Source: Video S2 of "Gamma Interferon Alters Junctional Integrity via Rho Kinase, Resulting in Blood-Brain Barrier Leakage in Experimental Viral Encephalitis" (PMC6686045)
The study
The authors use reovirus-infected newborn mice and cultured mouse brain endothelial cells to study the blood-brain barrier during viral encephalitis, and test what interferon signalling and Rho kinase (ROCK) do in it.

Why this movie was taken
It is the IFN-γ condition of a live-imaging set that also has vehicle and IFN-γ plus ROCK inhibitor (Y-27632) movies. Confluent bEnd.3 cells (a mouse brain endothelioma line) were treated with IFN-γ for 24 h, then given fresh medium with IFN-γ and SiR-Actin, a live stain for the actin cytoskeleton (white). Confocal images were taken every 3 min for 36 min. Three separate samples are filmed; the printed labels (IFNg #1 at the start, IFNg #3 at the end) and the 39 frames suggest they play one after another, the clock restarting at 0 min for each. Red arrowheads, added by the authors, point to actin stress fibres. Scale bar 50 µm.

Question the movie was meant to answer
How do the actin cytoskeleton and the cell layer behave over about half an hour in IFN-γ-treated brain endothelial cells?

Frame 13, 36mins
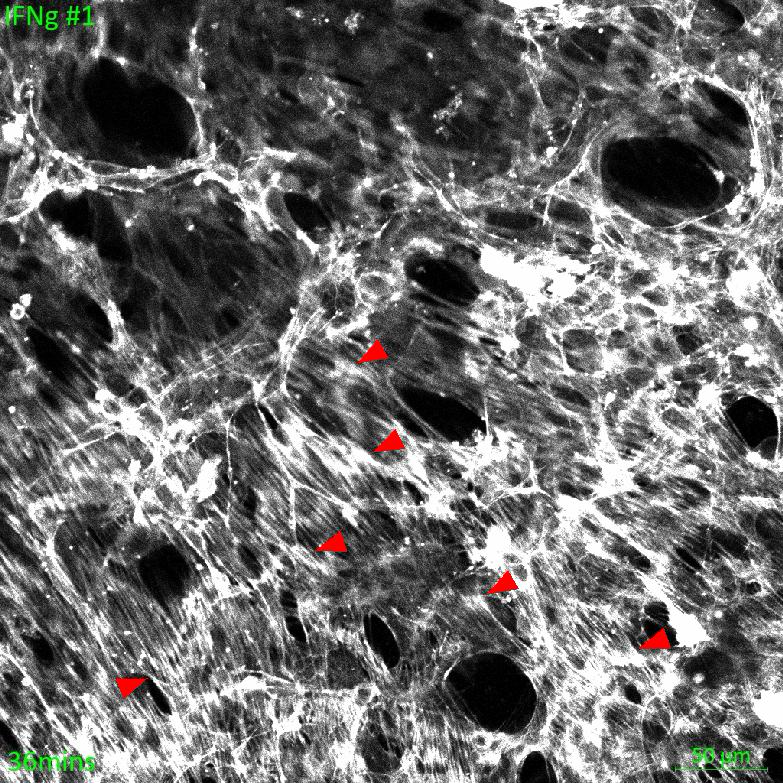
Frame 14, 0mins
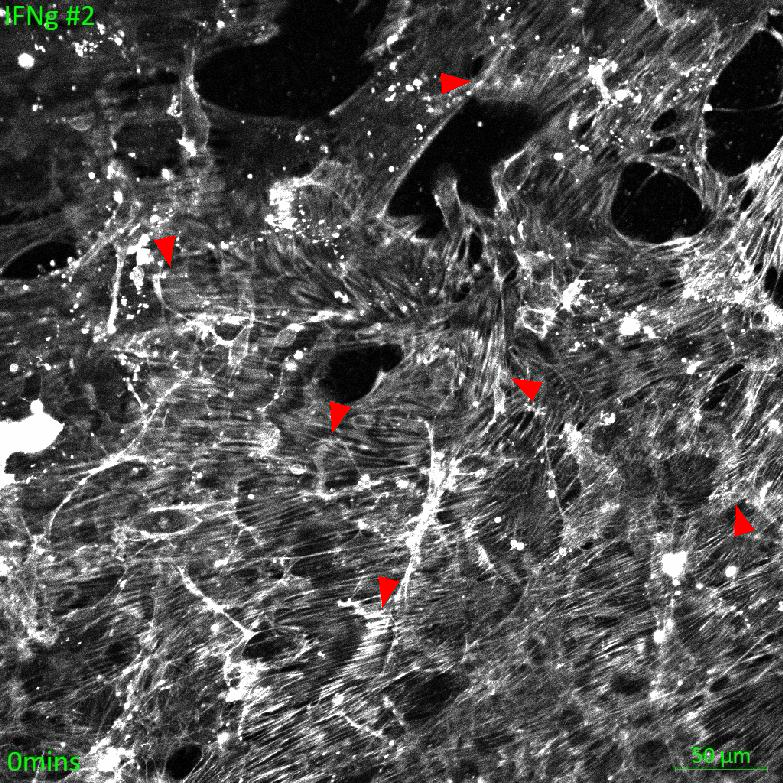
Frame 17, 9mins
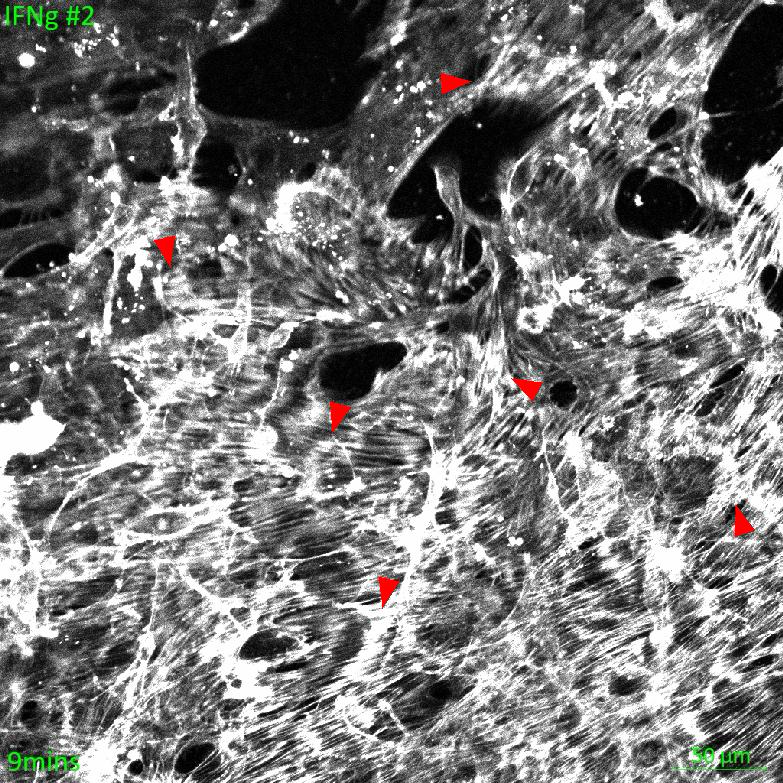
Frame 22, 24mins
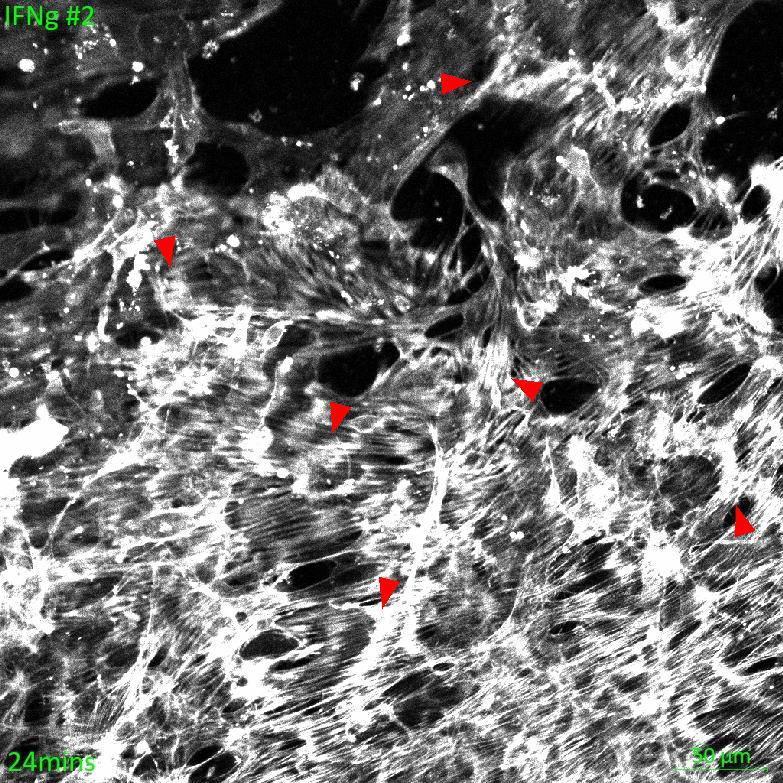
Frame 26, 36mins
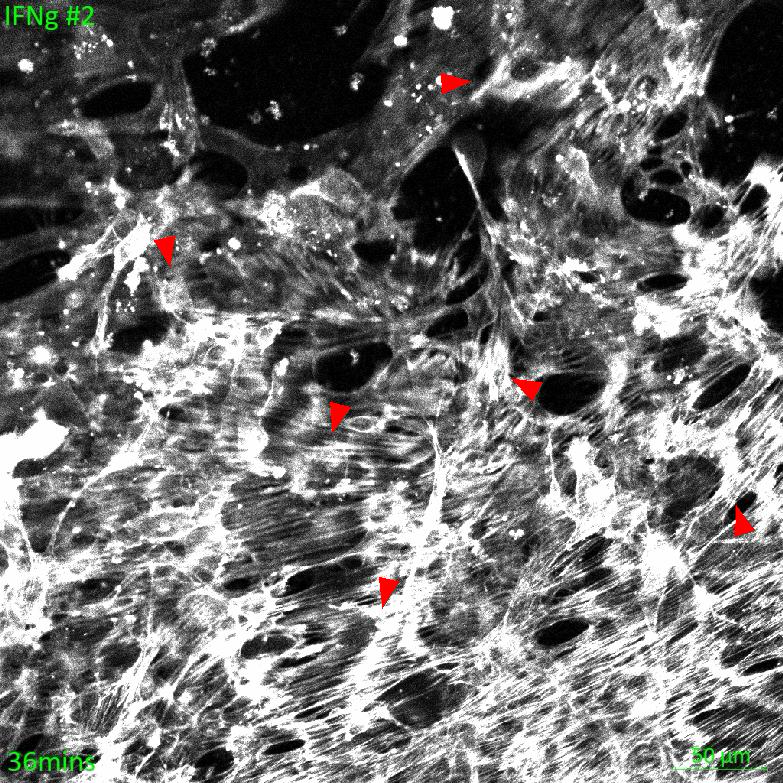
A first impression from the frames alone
One hole closes behind a perforated actin sheet while gaps close by keep widening. Seen: the rim moves in throughout the sample, and rounded pores separated by thin actin strands lie in the sheet that advances over the upper part. Known: endothelial cells can seal micron-scale holes with lamellipodia or contractile rims. Inference: the pores could be failures of the new sheet as it spreads, or spaces between separate protrusions. That the hole closes within the same treated field means IFN-γ exposure does not abolish repair, and raises the question of what allows it here only.

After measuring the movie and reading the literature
A hole shrinks while small new holes open
In an interferon-treated layer of brain vessel cells, one 43-µm hole loses about two thirds of its area in 36 minutes while four small holes open in the older cell layer beside it; this is the minority behaviour (4 of 16 tracked holes shrink, 8 grow), looks like ordinary gap turnover, and its cause is untested.

What speaks against a special repair event comes first. Of 16 compact holes followed in the IFN-γ samples, 4 shrink, 4 stay flat and 8 grow. The tests that would give a cause (membrane, myosin, z-stack, perturbation of this hole) cannot be run here. A repeat under ROCK inhibitor is not clean: one hole narrows by eye and by one segmentation, but at looser thresholds it joins its side slits and hardly changes. Vehicle samples lie in a different focal plane.

The shrinkage of this hole is nevertheless real. It falls in every frame to about a third of its area, at three fixed thresholds and after brightness normalisation, from 43 to 26 µm across. It does not seal. Blurring and brightening the first frame artificially removes 9% to 34% of its apparent area, so display may contribute, but the loss is 67%. Debris on its floor stays put. The texture around it converges from all sides, while a widening hole in sample 3 gives the opposite sign. A second hole, in sample 1, shrinks from 228 to 30 µm².

The perforations need redescribing. They are absent at first, appear after 12-15 minutes and number four at the end. By position 40% of their area overlaps the old hole, but traced back by optical flow none begins in it. They therefore open in older tissue and are carried inward, rather than being failures of a freshly spread sheet. At the top, the rim advances 13-18 px, the pore zone about 7 and the tissue further back 3-5, so this zone lengthens. That stretch causes the pores is an inference. Whether they are open or thin unlabelled membrane is unknown.

Neighbours do not all keep widening: five widen or appear, one widens then narrows, one slit vanishes and the large edge gap levels off. Counting nearby openings, local open area still falls to 54-59%. Over the field, dark area rises from 9.2% to 11.7%, in line with the paper's claim of separations.

The paper describes separations and contraction; I found no mention of shrinking gaps in its text, although Fig 8A outlines some that get smaller. The nearest work I opened, PMC4320108, shows lamellipodia refilling thrombin-induced gaps; gap lifetimes and recovery are also known. What is left is one modest example in IFN-γ-treated bEnd.3. The hole shows that a gap can still shrink under IFN-γ, not why, nor that IFN-γ spares repair in general.

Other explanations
1. Purse-string closure, about 15%. For: inward movement on all sides. Against: rim actin is not enriched (rim/outer 0.65-0.77), though clipping weakens this. ROCK-inhibitor evidence cannot decide, as the shrinkage there depends on threshold.

2. Passive area exchange: neighbouring gaps open and the slackened tissue lets the hole collapse, about 15%. For: the gap above widens while its lower border moves down; in ROCK-inhibitor sample 2 the hole narrows while side slits open with little net change. Against: the gap above later shrinks while this hole keeps shrinking; local open area here falls to 54-59% rather than being conserved.

3. Focus or display artefact as the whole effect, about 5%. For: simulated blur and gain remove 9-34%. Against: loss is 67%, texture converges, and a widening hole gives the opposite sign under similar blur.

4. Pores are failures of a newly spread sheet (first reader), about 5%. For: 40% of pore area lies on ground that was open at the start. Against: traced back, none starts in the hole, and they appear only after 12-15 min.

5. Pores are thin unlabelled membrane rather than openings: not testable with actin stain alone.

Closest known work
Nearest: PMC4320108 (opened by passages): in thrombin-treated HUVEC with GFP-actin a gap opens by recoil and lamellipodia then fill it. Same: gap refilling in a monolayer treated to weaken it. Differs: small three-cell gap, acute agent, no pores behind the rim described in the passages read. Left as new: one IFN-γ brain endothelial hole shrinking with openings in older tissue beside it.

PMC9675837 (opened by passages): RhoA/Rac1 balance governs gap formation and recovery; polymerisation aids closure; Y-27632 raises protrusions and gap density. Differs: HUVEC, no IFN-γ.

PMC6497229 (opened by passages): spontaneous HUVEC gaps with finite lifetimes. Differs: no cytokine.

PMC4309897 (opened by passages): keratinocyte gaps over non-adherent areas close by large-scale tissue contraction. Same: tissue convergence. Differs: engineered gaps, hours.

PMC5490010 (abstract only): actomyosin-ringed transcellular tunnels; possible relative of the pores, untested.

PMC6686045 (source, opened).

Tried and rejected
Uniform drift. Threshold or brightness as sole cause. Closure unique to this hole (sample 1 hole). Pores as failures of new sheet. Bright contractile ring. My earlier claim that closure repeats under ROCK inhibitor, withdrawn as a clean repeat because it is threshold-dependent. My earlier statement that the tissue band behind the pores hardly moves, corrected to 3-5 px. Automatic counts elsewhere (vehicle 12 of 41 objects shrink, 22 grow; ROCK inhibitor samples 2-3, 10 of 25 shrink, 11 grow) are not used for comparison, since many objects are dim cells or merge. ROCK-inhibitor sample 3 edge gap did not clearly close.

